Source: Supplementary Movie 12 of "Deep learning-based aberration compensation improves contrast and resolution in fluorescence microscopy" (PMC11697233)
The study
The authors train neural networks to compensate computationally for optical aberrations in 3D fluorescence images, and test them on several samples and microscopes, including living C. elegans embryos.

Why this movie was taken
It applies a three-network chain to a developing embryo, to follow closely packed cells and neurites. Strain DCR6268 carries membrane-targeted GFP under the ttx-3b promoter, labelling head neurons (the paper studies AIY and SMDD) and gut cells; its separate mCherry gut nuclear marker is apparently not shown. Left, "Raw": single-view light-sheet (diSPIM) data. Right, "3-step DL": the same data after networks for de-aberration, deconvolution and resolution enhancement trained on expanded embryos; this is a computed prediction. Grey level is GFP signal, probably as maximum intensity projections. Imaging began at the bean stage: one volume per minute (50 slices, 1 µm steps, about 1 s each) for two hours. Printed clock 0 to 119 min; scale bar 5 µm. With 240 frames, time points may be repeated or the view may change; this is unsure.

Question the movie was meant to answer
How do the labelled cells and neurites change over the recording, and what can be followed in each panel?

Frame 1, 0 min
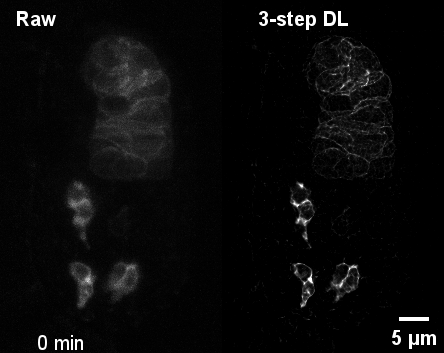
The embryo is a bean-stage *C. elegans* in which membrane-targeted GFP outlines two tissues: the developing gut and a few head neurons. The gut primordium consists of large, tightly packed epithelial cells that will form a tube. The neurons are small and, in normal development, extend neurites into the nerve ring, the head's main neuropil; in other work five pairs of sublateral neurons pioneer it between the bean and comma stages (PMC5874040), and TTX-3 first appears in the newborn AIY and SMDD sister neurons at about this age (PMC9126393). Over the next two hours the embryo normally begins to elongate while neurons shift position and grow processes, so the experiment tests whether cell borders and thin neurites can be followed through this.

At the start, the gut cells already form a compact block with broad shared borders, most crowded at the end far from the neurons. The neurons lie beyond its other end, probably toward the head, in three small clusters. Their cell bodies are rounded with dim interiors, and signal is strongest where neighbours touch, as expected when two labelled membranes meet. The cluster nearest the gut tapers into a short process pointing away from it, so outgrowth has probably begun. Across from it, a very faint outline may be a cell only starting to express the reporter. AIY and SMDD cannot be told apart yet. The predicted panel sharpens these outlines, but its finest gut filaments lack clear raw counterparts.

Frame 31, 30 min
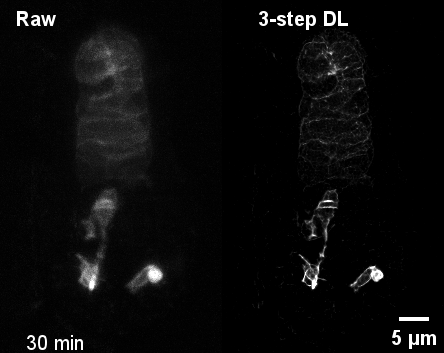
The neuron nearest the gut has lengthened its process away from the gut. The process tapers in open space until about 15 min, then meets the next cluster by 20–25 min and remains a continuous strand in both panels. This fits neurite outgrowth, although projected overlap does not prove contact. Its neighbour puts out a side extension around 15 min that ends as a small branched piece, while the far cluster sprouts thin spikes, probably filopodia exploring for a path.

In the cluster across from it, one angular cell rounds up between 20 and 25 min and by 30 min is a small, intensely bright sphere. Condensation without visible division suggests programmed cell death, common in *C. elegans* neural lineages, but mitotic rounding remains possible.

The gut straightens, lengthens slightly and stacks its borders crosswise, consistent with early elongation, possibly combined with embryo rotation. The faint outline never brightens; from about 20 min it passes behind the neuron pair and can hardly be seen there by 30 min, which gives no support to my suggestion of newly starting expression.

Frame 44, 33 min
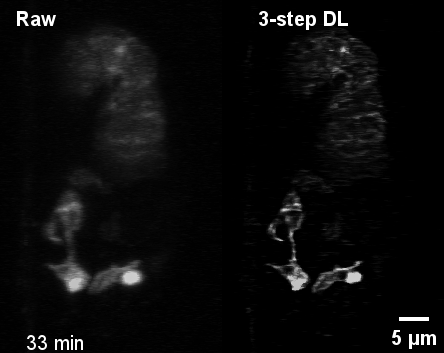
Little time passes: the clock stops at 33 min and the embryo is then shown from a turning viewpoint, so the gut's apparent bending and the two far clusters drawing together are not movements. In those three minutes, the cell beside the bright sphere puts out a short, thin spike, probably a filopodium or early neurite. The sphere stays round and undivided, which favours a dying cell over the usually brief rounding of mitosis. In the opposite cluster, a bright elongated patch becomes a compact body, perhaps a second condensing cell and possibly its left-right counterpart.

The turned view clarifies how the cells are arranged. The long process still reaches the next cluster, making a chance overlap less likely, though contact remains unproven. The neuron's side branch curves like a hook. The gut is bent in depth, as expected for a folding embryo; its borders blur because axial resolution is poorer. The dim cell now shows as a faint rounded outline clear of the pair, so it had only been hidden behind it.

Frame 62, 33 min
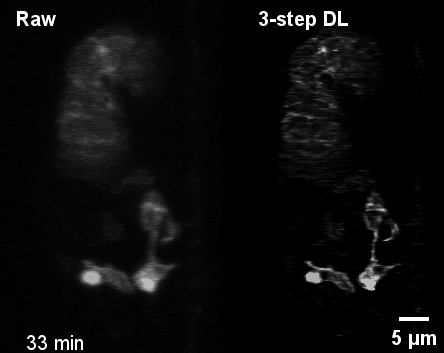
No time passes: the clock stays at 33 min while the viewpoint swings to an almost mirror-image view, so the embryo's cells have not moved or grown. What the turn adds is anatomy.

The gut looks straight, with crosswise borders, when viewed face-on, but hooks at its far end from the side. *C. elegans* embryos normally fold ventrally, so the hook's inner side is probably ventral; the neuron nearest the gut lies on that side, as expected for the ventral head. The two far clusters overlap when the hook is most open and separate face-on, which supports their being left-right counterparts. Each pairs a bright compact body with a paler cell, and the second body sits beside a ring-like cell outline, so it may be a separate condensing cell.

The process reaches its cluster from every angle, making real contact likely, though not proven at this resolution. The faint outline recurs as a closed oval, so it is probably a whole cell that expresses the reporter weakly.

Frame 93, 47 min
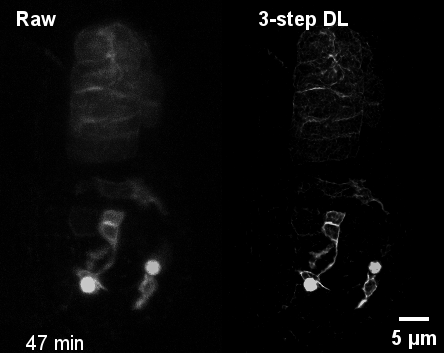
The neurons keep wiring up while a second head cell appears to die. Once the view returns face-on and the clock resumes, the pair nearest the gut resolves into two cell bodies joined by a bright shared border. The long process still reaches its cluster, and the shorter, hooked one lengthens toward the same cluster from 36 to 47 min with a broad, irregular tip, probably a growth cone. AIY and SMDD are known lineage sisters (PMC9126393), so this pair could be one of each, though nothing here identifies them.

The ring-like cell fills in to a solid sphere between 34 and 38 min, so the ring and bright patch were probably one condensing cell, not two as I suggested. The first sphere remains undivided, strengthening the case for programmed death over mitosis. Its companion elongates into a tapered process.

The dim cell persists as an angular outline. Beside the gut, a faint profile broadens, possibly its rear part folding back as the embryo elongates.

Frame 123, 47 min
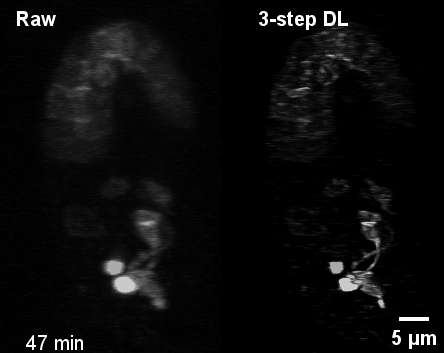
No developmental time passes: the clock stays at 47 min while the view turns, so nothing here is growth or migration. The turn does show that the gut has folded more deeply since 33 min. Its rear limb now runs back alongside the front one across a clear gap, supporting my reading of the faint profile beside it and fitting progress from comma toward early 1.5-fold shape. Measured round the bend, the gut is about 41 µm long, against about 38 µm at 33 min, so it is mainly bending.

The neuron pair sends out two separate processes that converge on the neighbouring cluster, so the hooked one is an independent neurite, though its contact remains unproven. The tapered companion of the first sphere stretches across toward the second sphere's cluster; in this view its body lies against the second sphere, but from other angles they come apart, so that is overlap. Both spheres stay compact from every angle, consistent with condensed cells. The dim cell again closes into a box-like outline, and the faint band near the gut separates into two patches, probably distinct cells.

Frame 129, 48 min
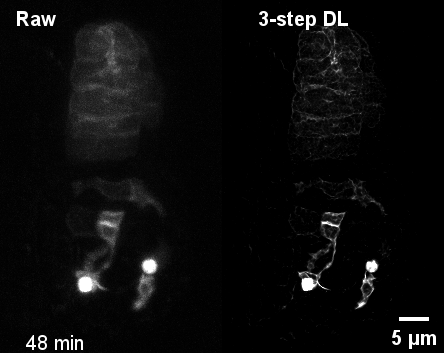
Only about a minute of development passes. As the view turns back face-on, the two head clusters separate, and this is not migration. Both neurites from the pair still head for the neighbouring cluster: the long one runs unbroken to the cell beside its sphere, while the shorter, broader one seems to end just short, so its tip is probably still searching. The cell there carries a thin, curved process pointing across the gap toward the opposite cluster. It may be an early neurite heading for the midline, but the turning view prevents measuring any growth.

Face-on, the tapered companion of the first sphere meets that sphere only at its narrow end. Both spheres remain undivided.

The faint patches near the gut join into a continuous band with a tapering end, probably adjoining cells. In the gut, a bright lengthwise seam near the fold probably marks where left and right cells meet, perhaps at the future lumen.

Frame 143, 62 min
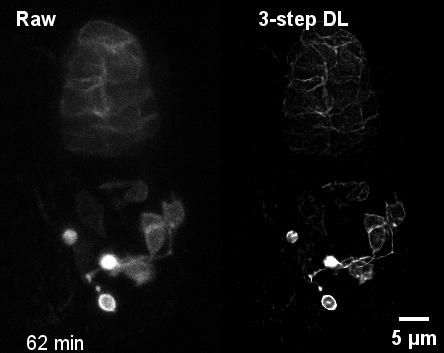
The embryo starts to roll about its long axis. It swings aside at 54 min and returns at 55 min, then changes pose every minute from 57–58 min, so much of the apparent cell movement is rotation. The gut now shows a lengthwise seam crossing its paired borders, supporting my reading of a left-right midline.

The tapered companion of the first sphere changes in a way rolling cannot explain. It holds two prongs toward that sphere from about 51 min, rounds up with the prongs still attached at 57–59 min, and by 62 min is a bright-rimmed body with a small fragment nearby. This may be a third condensing cell, since the second sphere also began as a ring, though mitotic rounding is possible. The first sphere dims between 60 and 62 min, perhaps through corpse breakdown, though greater depth could also dim it; the second stays bright.

The second sphere's cluster extends its thin process across the gap. From about 50 min a much fainter strand bridges its tip and the pronged cell, and at 58 min the two look joined by one continuous strand. By 61 min the process ends short in a swollen tip, so contact is unproven. The pair's neurites run together into this cluster, one with a sharp bend, suggesting an early bundle.

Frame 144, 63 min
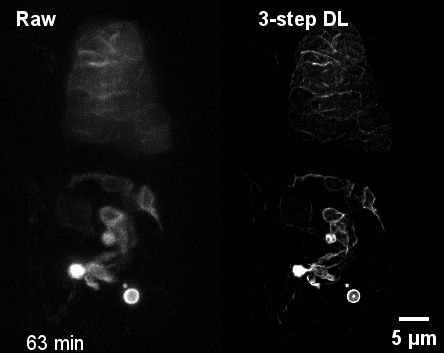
The embryo makes another fast roll about its long axis, perhaps driven by the first muscle twitches, which other work dates to about 430 min after fertilisation (PMC9448323). In one minute the rounded ring-like cell and the bright second sphere swap sides, the dim first sphere swings over to the neuron pair, and the gut's lengthwise seam gives way to crosswise borders, too coordinated for separate migrations. The advancing clock and the ring's still crisp outline favour a real roll over a turned view. The first sphere stays dim in its new pose, which favours breakdown over depth.

The roll separates overlapping neurons. An angular cell beyond the pair carries a tapered process that ends freely, while the pair's strands still curve into the second sphere's cluster, so the sharply bent neurite probably belongs to the pair. The forked process now looks short and lobed, probably foreshortened, and ends well short of the ring-like cell's fragment, so contact is unlikely. That cell stays round and undivided, consistent with condensation. Near the gut, the faint band is a cell body with a long, arching process.

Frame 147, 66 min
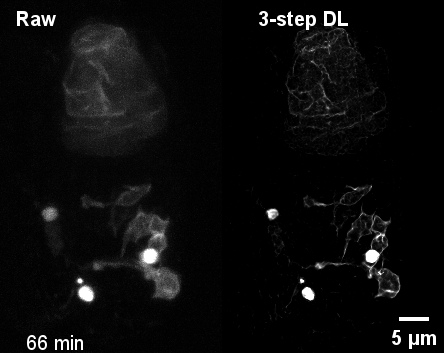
The embryo keeps rocking back and forth about its long axis, probably driven by early muscle twitches. It swings one way at 64 min, nearly returns at 65 min, then rolls strongly the other way by 66 min. Such reversals while the clock advances make a turned viewpoint unlikely. The gut turns with the head cells, exposing a zigzag lengthwise seam, as expected where left and right cells interlock.

The rolls expose the neurons' shapes. The process from the second sphere's cluster spans much of the head and ends in a swollen tip, probably a growth cone, so its stubby look at 63 min was foreshortening; its growth cannot be measured. A broad cell body sits at its base. The arching cell near the gut is spindle-shaped with processes at both ends, suggesting a bipolar neuron.

The ring-like cell becomes a solid, bright oval with its fragment still separate. This strengthens the case for a third dying cell, although depth may add to its brightness. The first sphere stays at about half its former brightness through every pose from 63 to 66 min, so that loss is not just depth.

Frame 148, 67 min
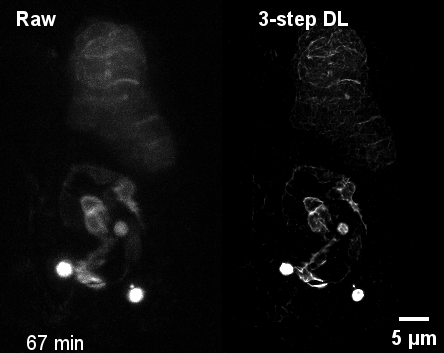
The embryo rolls about its long axis again, as expected if early muscle twitches are rocking it. In one minute the second and third condensed cells swap sides, and the dim first one swings from the head's far edge to beside the neuron pair, while all three keep nearly the same level along the body. Independent migration would not be so coordinated. The gut turns too, showing crosswise borders instead of its zigzag seam, with its folded limb emerging at one side.

The new angle shows the pair as two cell bodies sharing a bright border. A broad strand links them to the second sphere's cluster, supporting the bundle I suggested. The long process from that cluster looks short here, and beyond its tip a very thin strand curves around the head to a faint, elongated cell beside the first sphere. The strand may be that faint cell's own neurite, approaching the tip as a future nerve-ring partner would, but its owner is unsure.

All three condensed cells remain undivided, consistent with death. The third looks rounder and its fragment fainter, which viewing angle could explain.

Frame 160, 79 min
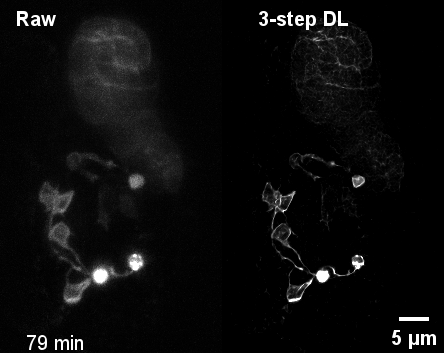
The embryo keeps elongating while muscle twitches probably rock it. At 69 and 77 min it returns to nearly the same orientation, so growth can be compared: the gut's rear limb has advanced roughly 7 µm, to the level of the neuron pair. In other work, early elongation is driven by epidermal actomyosin, and muscle contraction takes over after about two-fold (PMC6027879).

The third condensed cell, solid until about 73 min, becomes mottled from 75 min, with bright internal specks by 79 min but no loss of size. Break-up without division favours corpse degradation over mitosis. The second sphere is still solid and bright, while the first, the earliest to condense, stays dim in every pose, so the three are probably at different stages of breakdown.

The pair's bodies lose their broad shared border by 77 min and show a gap at 79 min, partly exaggerated by the roll. Their two neurites still converge on the second sphere's cluster, so the bundle persists. The long process keeps a swollen or upturned tip just short of the third corpse. A fainter strand continues past that tip toward the faint cell at 69 and 73 min, supporting my reading of it as that cell's own neurite.

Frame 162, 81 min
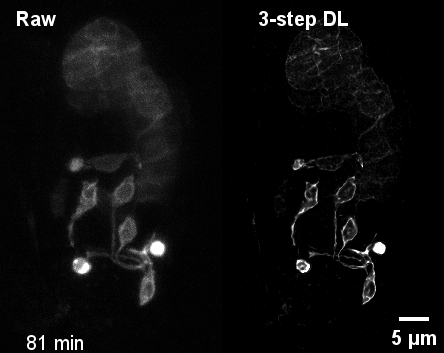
The embryo rolls strongly about its long axis in each of these two minutes, probably through muscle twitching, because gut, neurons and corpses change sides together while keeping roughly the same order along the body. The new angle lays out the early circuit rather than showing new growth.

The two bodies crowded together at 79 min now lie about 5 µm apart, so their overlap was largely projection. One, the angular neuron beyond the pair, sends its process toward the ring region, ending freely near the third corpse. The other is a pair cell, whose long process runs beside that of the pair's second cell forward to a common crossing point, where neurites turn sideways and curve in a narrow loop into the second sphere's cluster. This resembles a forming nerve-ring bundle and strengthens that reading.

The long process also passes this crossing and ends in a small fork short of the corpse, so the apparent contact at 79 min was probably overlap. The third corpse stays mottled and the second solid, consistent with uneven degradation.

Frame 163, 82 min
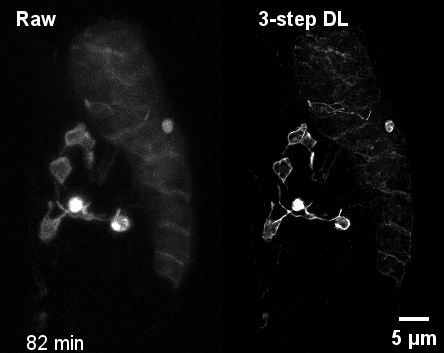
The embryo makes another strong roll, now combined with a slide or bend along its axis, as expected if muscle twitches are moving the whole body inside the eggshell. All the head cells and corpses shift about 7–10 µm toward the broad part of the gut, and the dim first corpse swings across the head to overlie the gut. The gut's rear limb, hidden at 81 min, now runs well past the neurites, with evenly spaced crosswise borders where successive gut cells meet. Elongation cannot be that fast, so body sliding may also have added to the 7 µm advance I estimated earlier.

The narrow neurite loop flattens into one strand passing beside the second sphere, as a curved bundle would when seen edge-on. The strand seems to touch the third corpse in the prediction, but raw signal fades just short of it, so contact remains unproven. The stub on that corpse is probably the long process's forked tip. The third corpse keeps its bright clumps, and the second stays solid and bright.

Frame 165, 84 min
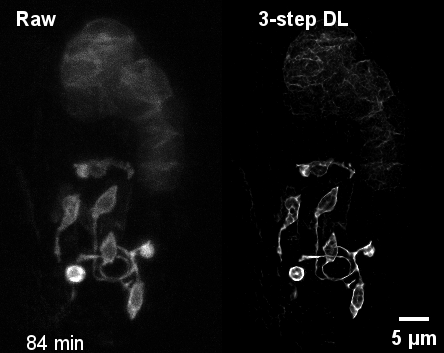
The neurites now lie as an open, nearly closed oval, the clearest sign yet of an early nerve ring. The embryo rolls and slides in each minute, so this is a newly exposed face rather than two minutes of growth: the same strands formed a narrow, side-on loop at 83 min. The oval is about 5 µm across and resolves in the raw data as at least two partly separate strands. One comes from the long process of a pair cell, which descends and curves around its edge. The dark centre is where the unlabelled pharynx would be expected, though an overlying cell body hides part of the oval, so closure is unproven.

The angular neuron beyond the pair still has a process ending freely near a corpse, probably the third, whose rim is bright around a central speck. The second corpse, solid and bright until 82 min, looks smaller and dimmer beside the ring at 83 and 84 min, perhaps from breakdown or depth. The gut's rear limb retreats about 16 µm as the head shifts the opposite way, confirming that sliding can mimic elongation.

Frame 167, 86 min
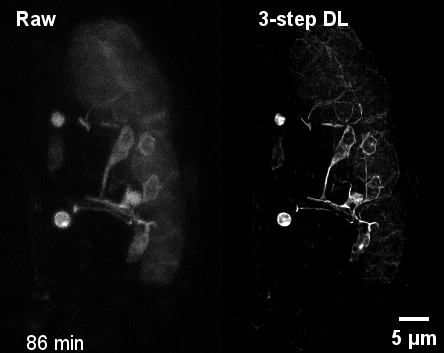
The labelled part of the nerve ring is an open arc rather than a closed hoop. The embryo rolls strongly in both minutes, turning the oval into a crescent and then, by 86 min, a nearly edge-on band. Two or three strands run side by side from the cluster holding the second corpse. One stops short, while another reaches about 10 µm to a flared tip, probably a growth cone, just shy of the third corpse. The near-closure I described at 84 min was therefore probably bowed strands overlapping in projection.

A tapered neuron from the other side now seems to meet the shorter strand, yet a minute earlier probably the same process ended about 6 µm away. Rotation explains this better than growth, so contact is unproven.

The gut's rear limb regains about 15 µm, too fast for elongation, again indicating body sliding. The third corpse stays round and mottled. The second corpse has dropped to about half its earlier brightness at 85 min and stays low in the new pose at 86 min, so breakdown now seems likelier than depth; its angular, spiked outline may be an overlapping living neuron.

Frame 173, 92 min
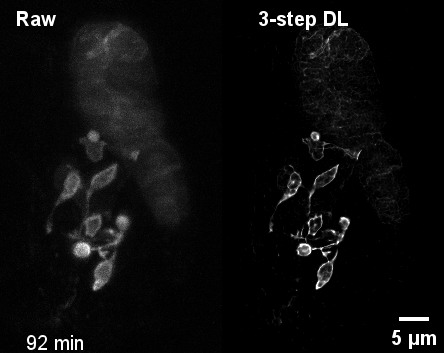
Twitching probably keeps rocking the embryo, but it returns to nearly the same orientation at 87, 88 and 91 min, giving a fair check on the wiring. Each time, the labelled bundle runs as two close strands from its base toward the third corpse, and the opposite neuron's beaded process ends freely several micrometres away. The early ring therefore remains an open arc, with no clear outgrowth in these four minutes. At 90 min the strands curl into hooked ends well clear of the corpse, so the contact suggested by other angles is mostly overlap.

The second corpse stays beside the bundle's base through the rolls, and at 92 min a strand seems to emerge from it, so part of what looks like it may be a living neuron alongside. Its own signal has remained at about half the earlier level in every pose since 85 min, which fits a corpse breaking down better than a neuron's cell body. The third stays round and bright, without visible clearance.

Between 87 and 91 min the gut's rear limb gains about 6 µm while the head shifts oppositely, so sliding again masks elongation.

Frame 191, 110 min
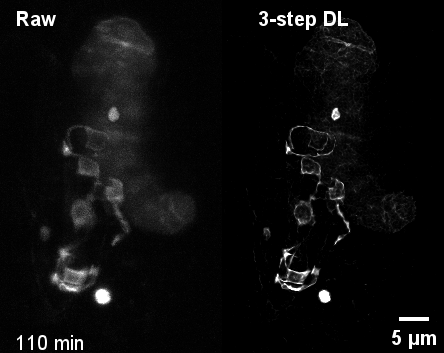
The nerve ring is taking on the form of a bundle curving around the head, but it is probably not closed. Twitching still appears to roll the embryo, and at 95 and 101 min it returns to nearly the same pose. The strands and the opposite neuron's process have similar reach both times, so there is little clear outgrowth. The face seen at 104 min shows neurites from two cell bodies descending into one broad arc, which a front cell joins by two short prongs. By 110 min the arc looks like a box about 7 µm wide, with an overlying cell body adding to the apparent closure. Another long process still ends about 5 µm short.

The second corpse, still dim, lies clear of the strands at 98 min, and probably again at 107 and 110 min, which supports a corpse rather than a living cell body. The brightest corpse, probably the third, is also isolated beyond the far end of the strands; its brightness dips only during the 104 min roll, suggesting a depth effect. The dim first corpse keeps its place beside the front of the gut.

Near the gut, a thin oval outline repeatedly flattens into a strand, perhaps a sheet-like cell or process wrapping the unlabelled pharynx.

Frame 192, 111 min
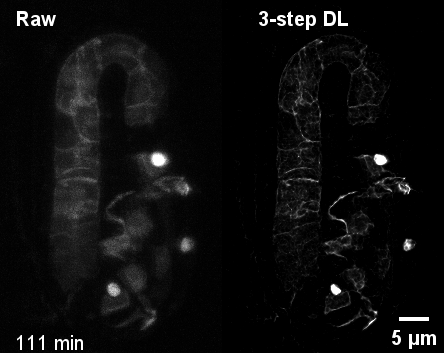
The embryo has turned end for end inside its shell within a minute. At 110 min the head ran from the dim first corpse and the oval-outlined cell beside the front of the gut to the ring strands, with the brightest corpse, probably the third, beyond them; now the same series runs the opposite way. Rolling alone would keep that order, so the animal has probably flipped or slid round its own fold. In other work slightly older embryos flip between dorsal and ventral coiling in seconds (PMC9448323).

The gut, blurred and overlapping at 110 min, opens into a J. Its long limb ends beside the dim corpse and the oval cell, so it is probably the front part; the short limb, ending near the brightest corpse, is then the rear. Measured round the bend the gut is about 58 µm long, against about 41 µm at 47 min. Sliding shifts the limbs but cannot change this length, so it is firmer evidence of elongation, to about the two-fold stage.

The ring strands probably now form the short bundle with a bright tip next to the brightest corpse, and closure is still unproven. Nearer the middle, another neurite bends sharply between two faint cell bodies. The forked strand beside the gut's front end probably belongs to the oval-outlined cell.

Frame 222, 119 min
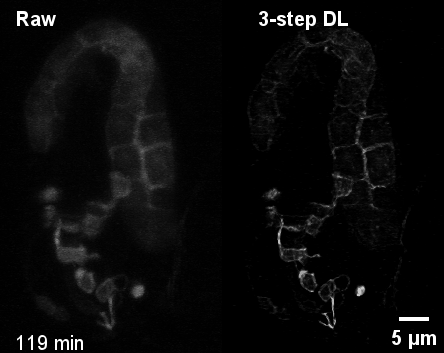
The early ring wiring persists but still shows no proven closure. The embryo rolls and slides until 119 min, probably by twitching, then the clock stops and the view turns to a near mirror image, so the swapped sides are not movement. The head stays reversed: at 114 min the dim first corpse lies just beyond the end of the gut's long limb, confirming that limb as the front, and neurites run from cell bodies near it along the head to the ring strands and the brightest corpse. At 116 min two parallel neurites from a cell overlying the gut run about 10 µm across the head. By 119 min they seem to meet the bright process of an angular neuron at a sharp corner, but a side view places that process well apart in depth, so the corner is largely overlap. The rearmost neuron, close to the gut's front end, keeps a process with a forked, hooked tip from several angles, so that shape is real.

The bright cap on the ring-outlined cell separates from it in side view, so at least three compact bodies remain, suggesting clearance is incomplete. The one beyond the ring, probably the third, dims sharply in the last two minutes, through depth or degradation.

The gut shows paired cells flanking its midline. Its fold has shifted along it, with no clear gain in total length since 111 min.

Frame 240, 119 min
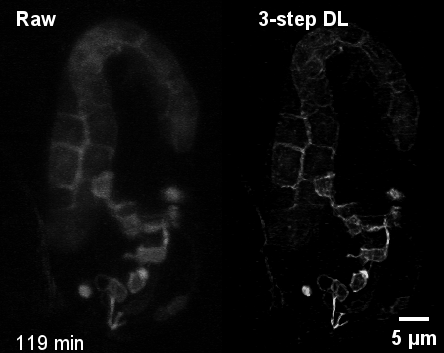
The embryo ends the recording folded, with its early ring wiring still an open arc. The clock stays at 119 min while the view turns back face-on, so no cell moves or grows here.

The turn shows the two parallel neurites bending in depth: from one side they sweep round as a hook, from another they run diagonally to the faint bodies beside the compact body beyond the ring. This fits a partial nerve-ring arc around the unlabelled pharynx. The angular neuron's bright process ends well away from them in side view, confirming that their sharp corner is overlap. The cell I described as overlying the gut stands clear of it in depth, so it is not attached there.

The ring-outlined cell's bright cap and the other brightest body lie up to about 15 µm apart at similar levels along the head. They could be left-right counterparts, but this is a guess. Both remain compact and undivided, consistent with uncleared corpses. The process of the rearmost neuron, near the gut's front end, stays hooked from several angles, so its curve is real.

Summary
Membrane GFP follows two tissues as the embryo elongates: gut epithelial cells arranging around a midline, and head neurons building part of an early nerve ring. At 0 min the gut is a compact block and one neuron in a pair has a short process. That process reaches the next cluster by 20–25 min, and its partner's neurite heads the same way by 47 min. Three head cells condense into compact bodies without visible division, probably by programmed death: the first rounds at 20–25 min and is solid by 30, the second fills in at 34–38, the third rounds at 57–60 and is solid by about 66. The first dims at about 60–64 min and the second at 82–85, each staying dim in later poses; the third turns mottled from 75 but stays bright to 110 min. The gut is folded by 47 min, when it measures about 41 µm round the bend, and reaches about 58 µm by 111 min. By 119 min it shows paired cells flanking a midline. The embryo rolls briefly at 54 min and constantly from 57–58 min, later also sliding, probably through early muscle twitching, so many apparent migrations are whole-body motion; between 110 and 111 min the head reverses its direction in the shell. Parallel neurites form an arc (84–92 min), never shown to close. Elongation is known to depend on epidermal contraction and, after about two-fold, on muscle (PMC6027879); neither is visible here.

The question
Partly. Before about 57 min, neurite extension, cell condensation and gut folding can be followed directly (0, 30 and 47 min). Later, rolling makes cell identities harder to keep, although the compact bodies can be traced minute by minute; matched poses at 69/77, 87/91 and 95/101 min help, as do the turned views at 33, 47 and 119 min. Raw data show cell bodies, compact bodies, thick processes and major gut borders. The prediction separates parallel strands, forked tips and cell outlines more clearly (86 and 119 min), but its faintest filaments, especially in the gut, often lack raw counterparts. Neither panel proves synapses, contacts or ring closure, or distinguishes AIY from SMDD.

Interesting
1. The first two compact bodies fade in the order they condensed, the first about 30 min and the second about 45 min after becoming solid, yet at least three bodies persist to 119 min. In the adult germline, corpse chromatin disappears within about an hour (PMC9388098), so clearance here may be slow, or stable GFP may linger in an engulfing cell. Death is likely for all three, but final identities are less certain after the head reverses. Lineage tracing, a CED-1 engulfment reporter and *ced-3* mutants would test this.

2. Rolling begins at 54–58 min and reverses within minutes. It may mark the onset of muscle contraction, which other work dates to about 430 min after fertilisation (PMC9448323); I am fairly confident of whole-body motion, less so of its cause. Muscle-defective mutants and faster imaging with a calcium reporter in muscle would test this.

3. The pair's two neurites converge on the same neighbouring cluster, one after the other, then appear bundled. The later may follow the earlier. The order is moderately well supported, but guidance is a guess. Single-cell labels and laser ablation of the first neuron would show whether the second still finds its path.

